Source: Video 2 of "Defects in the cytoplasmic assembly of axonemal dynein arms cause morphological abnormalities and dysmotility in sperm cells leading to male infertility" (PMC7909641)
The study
The authors examine men carrying variants in genes for dynein axonemal assembly factors, proteins that help put together the dynein motor complexes of cilia and flagella in the cytoplasm. They compare respiratory cilia and sperm flagella from the same men, using video microscopy, electron microscopy and immunofluorescence.

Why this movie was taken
It is part of the high-speed video analysis of living respiratory cells obtained by nasal brush biopsy. It shows a ciliated respiratory cell from individual OP-6 II5, who is homozygous for the DNAAF7 (ZMYND10) variant c.47T>G, p.Val16Gly. A separate movie shows control cells. This is a single greyscale transmitted-light view with no fluorescent marker described. The methods give an inverted microscope, 40x or 63x magnification and 25°C for cilia; which magnification was used here is not stated. There is no printed clock or scale bar, and the recording and playback frame rates are not given. The file has 126 frames.

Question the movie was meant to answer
What, if any, movement do the cilia of this cell show, and what is it like?

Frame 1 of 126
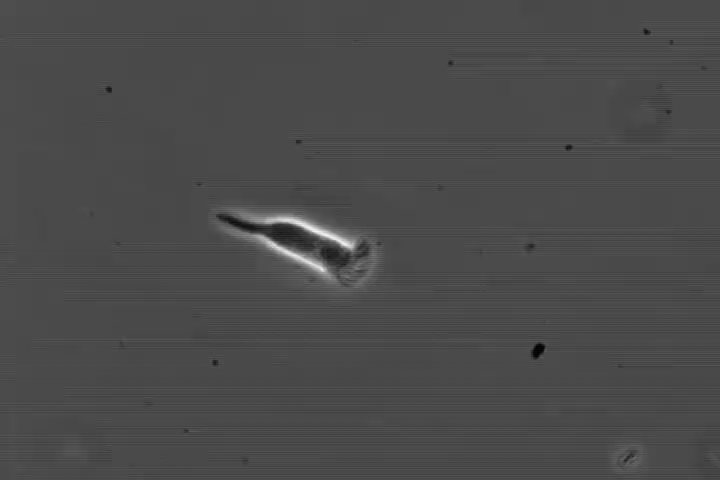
The cell is a multiciliated cell detached from the nasal lining, still columnar, with a narrow basal stalk that once reached toward the basement membrane and an apical face carrying a tuft of cilia. Each motile cilium normally contains a 9+2 microtubule axoneme. Outer dynein arms supply much of the power and beat frequency, while inner arms shape the bend. ATP-driven sliding between doublets becomes bending because the doublets are linked and anchored at the base, and in healthy airway the cilia beat many times a second in coordinated waves that move mucus.

The arms are preassembled in the cytoplasm. In other work, DNAAF7 (ZMYND10) acts there with chaperones to stabilise dynein heavy chains, and its loss usually leaves cilia without outer and many inner arms. The movie tests whether a cell homozygous for Val16Gly still powers any bending.

This cell has clearly built cilia: a dense tuft fans out from its apex, with individual shafts or bundles partly resolved, so ciliogenesis and extension went ahead, as expected if the defect lies in motor supply. The shafts point in differing directions, but one frame cannot separate stalled cilia from cilia caught mid-stroke. Later frames must show whether they change shape, and whether any shift is active bending or passive drift of the whole cell.

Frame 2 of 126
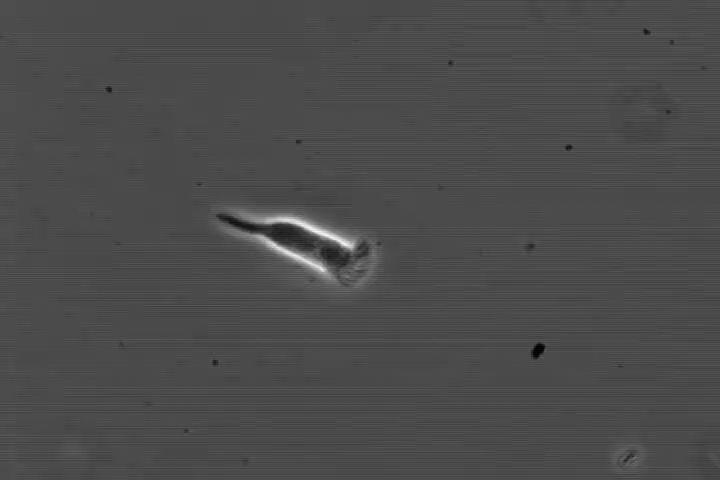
The cilia hold the same posture across this single-frame step: the shafts and bundles in the apical tuft keep their angles and curvature, and the cell body and basal stalk stay in place. No bend starts or travels along any shaft that can be resolved, and the cell is not being pushed or rocked by its own cilia.

This fits axonemes whose doublets are not being driven to slide, as expected if too few dynein arms were loaded, but it is weak evidence so far. The recording rate is unknown, so one interval may cover only a small fraction of a beat, and a slow or low-amplitude stroke could be missed. The stillness of the whole cell does mean that any later change in the tuft relative to the apical surface could be read as ciliary bending rather than drift.

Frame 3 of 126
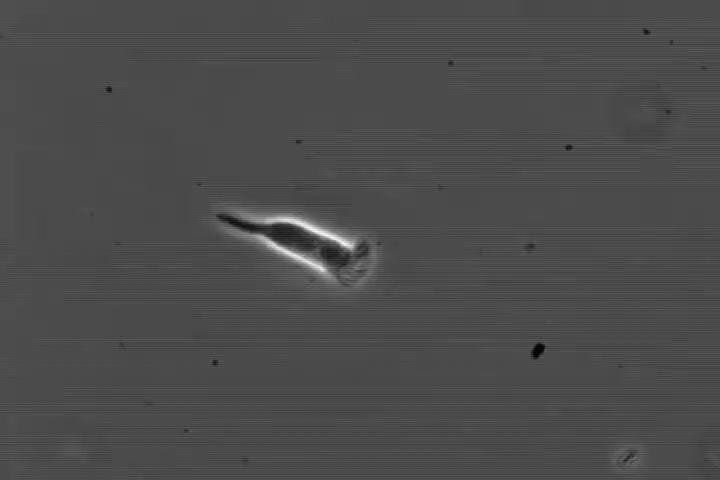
The cilia again show no bending: the resolvable shafts and bundles in the apical tuft keep the same angles and curvature, and the cell body and basal stalk hold their place. The small particle lying just beyond the ciliary tips also stays put, so the tuft is not visibly stirring the fluid next to it, although a particle stuck to the glass would look equally still.

Three matching frames make a fast, wide stroke less likely, because neighbouring cilia at different phases of a beat should not all look unchanged at once. They still cannot exclude slow or very small bending while the frame interval is unknown. The result remains consistent with axonemes that have too few working dynein arms to slide their doublets, but loss of ATP or damage during brushing could also leave a detached cell's cilia still, and this view cannot tell these apart.

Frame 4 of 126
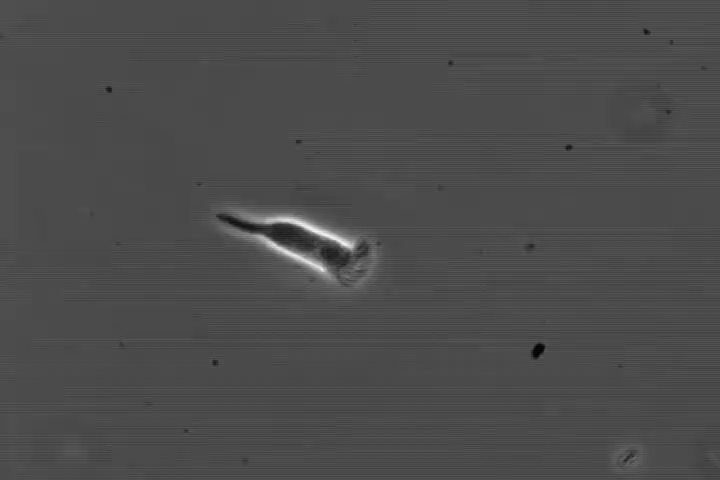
The cilia still show no visible bending: the shafts and bundles in the apical tuft keep the same angles and curvature as in the previous frame, and the apical border, cell body and basal stalk have not shifted. No shaft shows the start of a power stroke or a recovery bend, and the particle beyond the tips is again in place.

A fourth matching frame adds only a little, because the time it covers is still unknown. In the paper's control recording, cilia visibly change angle within the first four or five frames, so if both cells were filmed at the same rate, normally beating shafts should already have begun to move here. The differing shaft directions could therefore be a slowly changing or stalled posture, as expected if too few dynein arms were available to slide the doublets. Four frames cannot tell a fixed tuft from one that bends slowly, and cilia stopped by sampling damage would look the same.

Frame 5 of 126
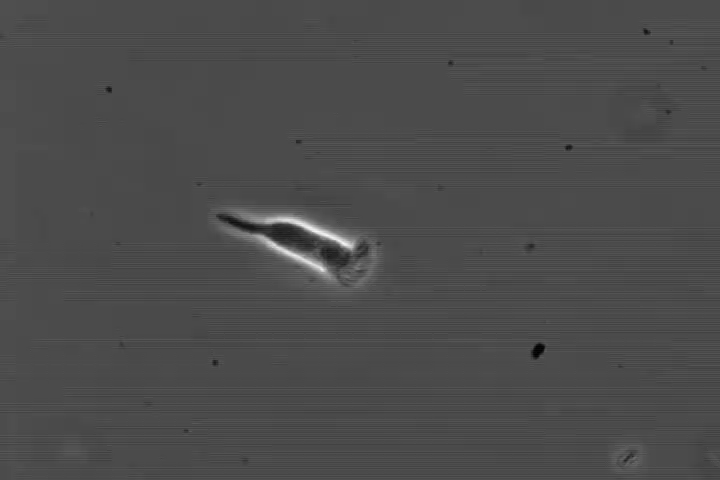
The cilia hold the same visible posture for another interval: the shafts and bundles of the apical tuft keep their angles and curvature relative to the apical border, and the cell body and basal stalk have not been tugged or rotated. Any creep of the shafts since the first frame is at the limit of what compression allows us to see. No bend starts or travels along any resolvable shaft, so there is no visible sign of dynein-driven doublet sliding.

The debris around the cell has not moved either, which means no flow is evident, but also that little time may have passed or that the particles are stuck. The control cilia in this study take about 9 to 10 frames per beat, so if the frame rates match, five frames cover roughly half a normal beat. That is enough to show that these cilia are not beating at the control pace, but too little to call them immotile. Too few preassembled dynein arms is a probable cause, given the DNAAF7 genotype, but this movie does not show the arms themselves.

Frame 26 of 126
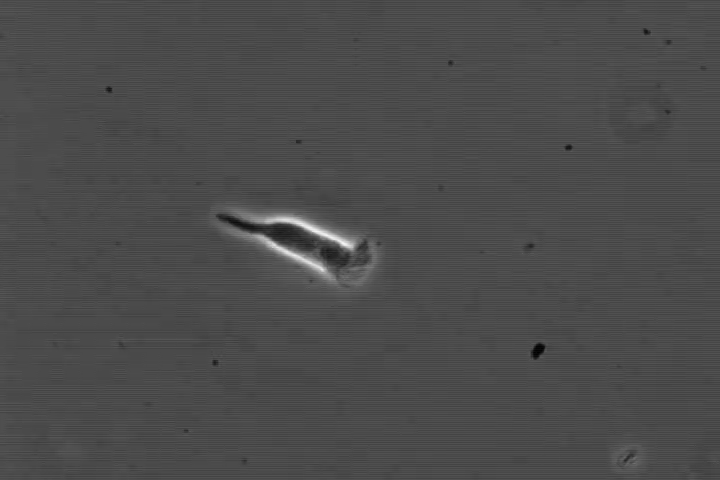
The cilia are moving: since about frame 13 a bundle from the middle of the tuft has swept toward the corner that carries the dark oblique bundle. By frame 26 it has nearly merged with that bundle, which now looks like a broad wedge, while the shafts toward the other corner spread into a smoother, paler fan. The apical border, cell body and stalk have stayed in place, so the shafts bent or pivoted relative to the cell. The sweep is gradual and in one direction, which compression settling would not produce.

The mid-tuft bundle has turned through about 20 degrees, roughly a quarter of a cilium's length at this level, and no bend can be followed from base to tip. The corner bundle has moved much less than its neighbour. Control cilia in this study complete a beat in about 9 to 10 frames, so if the frame rates match, this partial stroke is already slower than a whole normal beat. Some residual dynein arms, perhaps inner ones, could be producing weak, stiff flexing. Passive shafts nudged by flow are still possible, and whether the bundle comes back will help to decide.

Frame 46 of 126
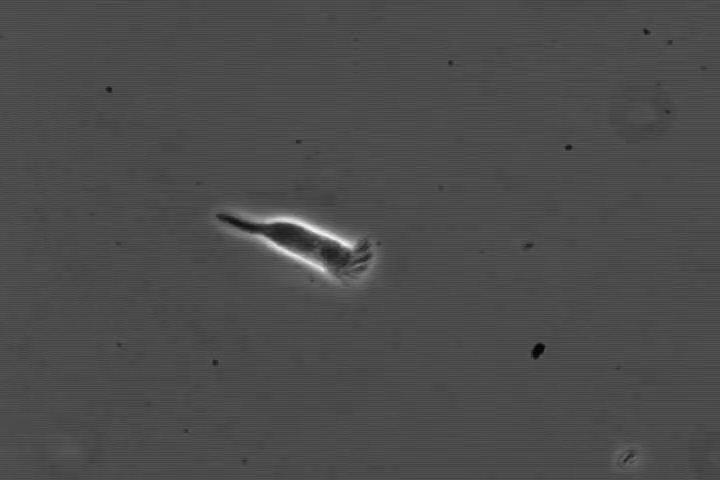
The cilia have carried on in the same direction: the mid-tuft bundle reached its most displaced position by about frame 29 to 33 and has been held there, and a second bundle has swept after it between about frames 30 and 42. The shafts now stand as separate, oblique bundles with gaps between them, drawn toward one apical corner, and the opposite corner is left with few. The cell body and stalk are unchanged and still sharp, so neither rotation nor refocusing explains this, and the change is too large for compression alone.

Neighbouring bundles moving one after another in the same direction look more like a slow, staggered stroke than like independent jitter, and the tuft then pauses, barely changing over the last few frames. Residual dynein arms could probably drive such weak bending, if Val16Gly leaves part of DNAAF7's function; in mice without the protein, brain cilia form but do not move (PMC6044906). The particle beyond the tips does not move, but it is as still as debris stuck to the glass while other particles wander, so it says nothing about flow. Only a return stroke would support back-and-forth bending.

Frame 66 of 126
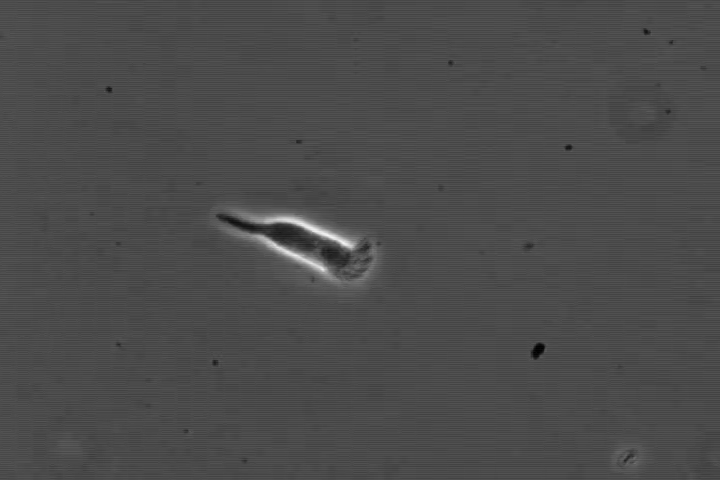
The cilia have reversed: from about frame 50 the bundles that had gathered toward one apical corner have been sweeping back toward the other, and the separate oblique bundles of frame 46 have given way to a closely packed, rounded cap. The cell body, apical border and stalk held still. A reversal relative to a still base favours back-and-forth bending over one-way drift. It is not a return to the frame 26 posture, because the shafts are now crowded toward the opposite side of the tuft.

The return is slow, about 25 degrees in 16 frames for the most easily followed dark bundle, and the dark bundle at the first corner hardly takes part. The bundles slide and blur into one another, so single shafts cannot be followed and no travelling bend is resolved; the mottled texture is partly compression. Enough dynein is probably loaded to slide some doublets, with a weak stroke that the cilia do not share equally. Frame timing is unknown, so no beat frequency can be given, but a control cilium completes about two beats in the frames this interval spans if the rates match.

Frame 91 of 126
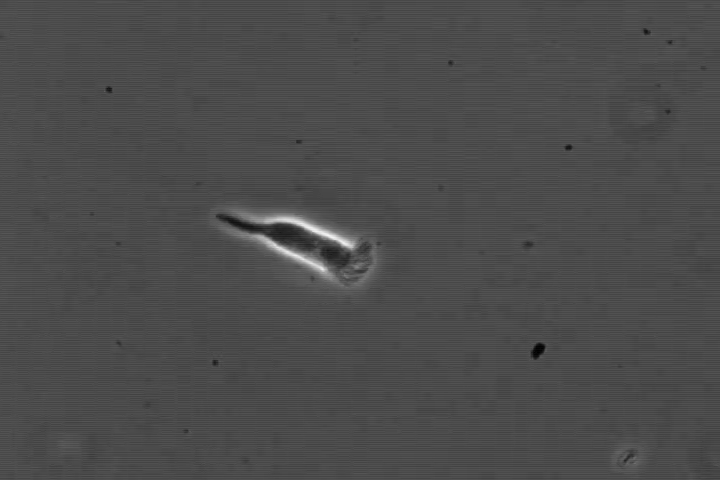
The cilia have continued the return sweep: the mobile bundles have spread on toward the opposite apical corner, and the rounded cap of frame 66 has opened into coarser, nearly parallel bundles whose shafts now reach further out at that corner. The apical border, cell body and stalk remain fixed. The sweep back has taken about 40 frames, longer than the sweep out, and it has carried some shafts well past the middle of the tuft.

The cilia still differ from one another. The bundle at the first corner has hardly moved, and a second dark bundle stays in mid-tuft while its neighbours pass on. Weak activity in axonemes that kept unequal numbers of dynein arms could explain this, although overlap in projection could hide some movement. Over the last few frames the bundles shift only subtly, with no distinct power stroke, recovery stroke or travelling bend. Particles far from the cell have wandered by less than the cilia have moved and not all in the same direction, so a common current is a poor explanation for the sweep. Fluid transport by the cilia cannot be judged.

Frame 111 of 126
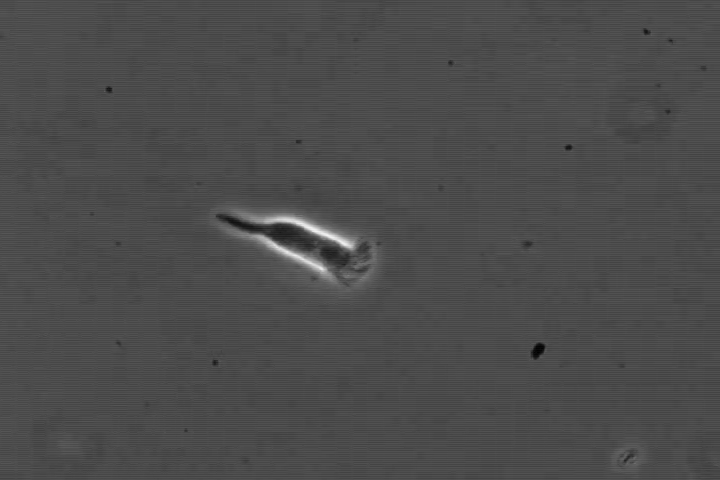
The cilia have slowed after their return sweep, with no sign of recovery to a strong stroke. The shafts that reached the far apical corner have gathered into a pointed wedge and stayed there since about frame 100. The mid-tuft bundle has darkened in place, and a paler gap has opened between the two, so the far group has parted from its neighbours. The apical border, cell body and stalk have not moved, so the shafts themselves were displaced.

The cell now resembles its posture at about frames 10 to 15, before the first sweep, more than any posture between. The mobile shafts have therefore gone out and come most of the way back once in roughly 100 frames, although overlapping shafts prevent following one cilium through that cycle. A control cilium would complete about ten beats in as many frames if the rates match. Weak sliding by remaining dynein arms is the probable cause. No power stroke, recovery stroke or travelling bend can be distinguished, and one slow excursion does not establish a rhythm.

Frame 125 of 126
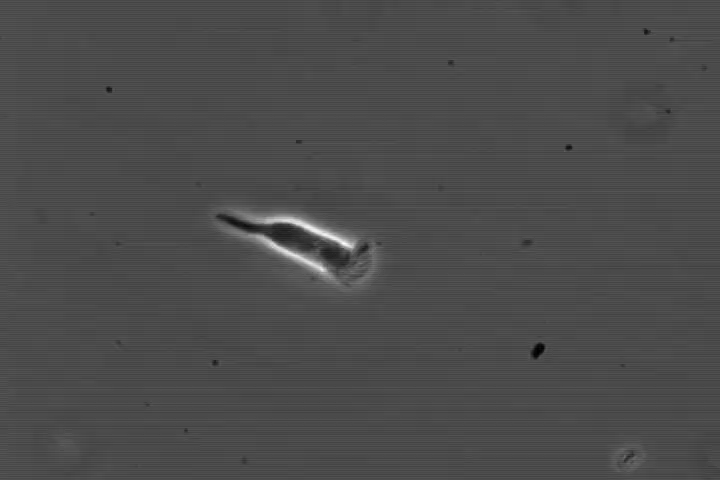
The cilia end this recording still rearranging slowly: since about frame 112 the shafts at the first apical corner have drawn together into a short, dark bundle, the pale gap has closed, and part of the mid-tuft bundle has shifted toward that corner, the direction of the first sweep. The apical border, body and stalk stay still. The sharper, finer look of the fan in the last two frames comes mostly from a refreshed compressed image, so it should not be read as a new movement.

The arrangement is closer to the opening frames, especially about frames 8 to 15, than to frame 26. The tuft has thus come back near its starting posture after one slow excursion and may be starting another, as weak bending by a few remaining dynein arms would allow. One return does not establish a rhythm. The particle beyond the tips is probably stuck, so fluid transport is untested. The cell built its cilia but shows only slow, partial movement, consistent with impaired DNAAF7-dependent arm assembly, which this view cannot confirm.

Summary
A multiciliated cell bends its cilia when dynein arms, preassembled in the cytoplasm, slide axonemal doublets. DNAAF7 normally supports that assembly. This cell had built a full apical tuft, so ciliogenesis had proceeded. The shafts looked unchanged in frames 1–5, which was too short to show immotility. A mid-tuft bundle then swept about 30 degrees toward one apical corner between about frames 13 and 30, a second bundle followed by about frame 42, and the tuft paused. From about frame 50 to 95 the mobile bundles swept back toward the opposite corner, then the tuft slowly regrouped. Frames 111 and 125 resemble frames 8–15 more closely than frame 26. The body and stalk stayed still, so the cilia moved relative to their base. The staggered, reversing excursion favours weak active bending, probably by residual dynein arms, over random wobble. No complete stroke could be followed along a single shaft.

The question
The cilia do move, but slowly, over a fraction of their length, and not all together. They make about one out-and-back excursion in roughly 100 frames, with no resolved power stroke, recovery stroke or travelling wave. In the control recording, cilia beat about once every 9–10 frames, swing further, and the cell cluster itself moves. If both were filmed at the same rate, which is not stated, this cell's cilia cycle about ten times more slowly. They are not simply inert: in cells from two other men in the study (OP-3141 and OP-516), the tufts keep nearly the same shape over 40 frames apart from drift or slow turning, whereas this tuft clearly rearranges. Real times are unknown, so I cannot give a frequency. Whether fluid is moved is untested, because the particle at the tips is probably stuck. Neither the dynein arms nor the variant's causal role is visible.

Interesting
1. The two sides of the tuft move differently: the bundle at one corner stays nearly still while its neighbours sweep past mid-tuft. Cilia on one cell may carry unequal numbers of arms, or beat in different planes. Confidence is moderate that the movement is unequal and low for the cause. Tracking single shafts at higher magnification, then staining the same cell for DNAH5 and DNALI1, would test this.

2. The residual movement is notable because loss of ZMYND10 in mice leaves brain cilia that form but do not move, and tracheal cilia without outer or inner arms (PMC6044906, PMC5895051). Val16Gly may therefore leave some function. Confidence is low, from one cell and one excursion. Longer recordings with a known frame rate, and ATP added to permeabilised cells with and without a dynein inhibitor, would separate motor-driven cycling from passive movement.

3. Several faint particles wander a few pixels during the movie. They share a weak drift in one direction but differ in the other, and they move less than the cilia do. Brownian motion with slight background flow seems likelier than ciliary pumping, and it would not readily explain the tuft's reversal. Confidence is moderate. Tracer beads near and far from the tuft would map any flow the cilia generate.

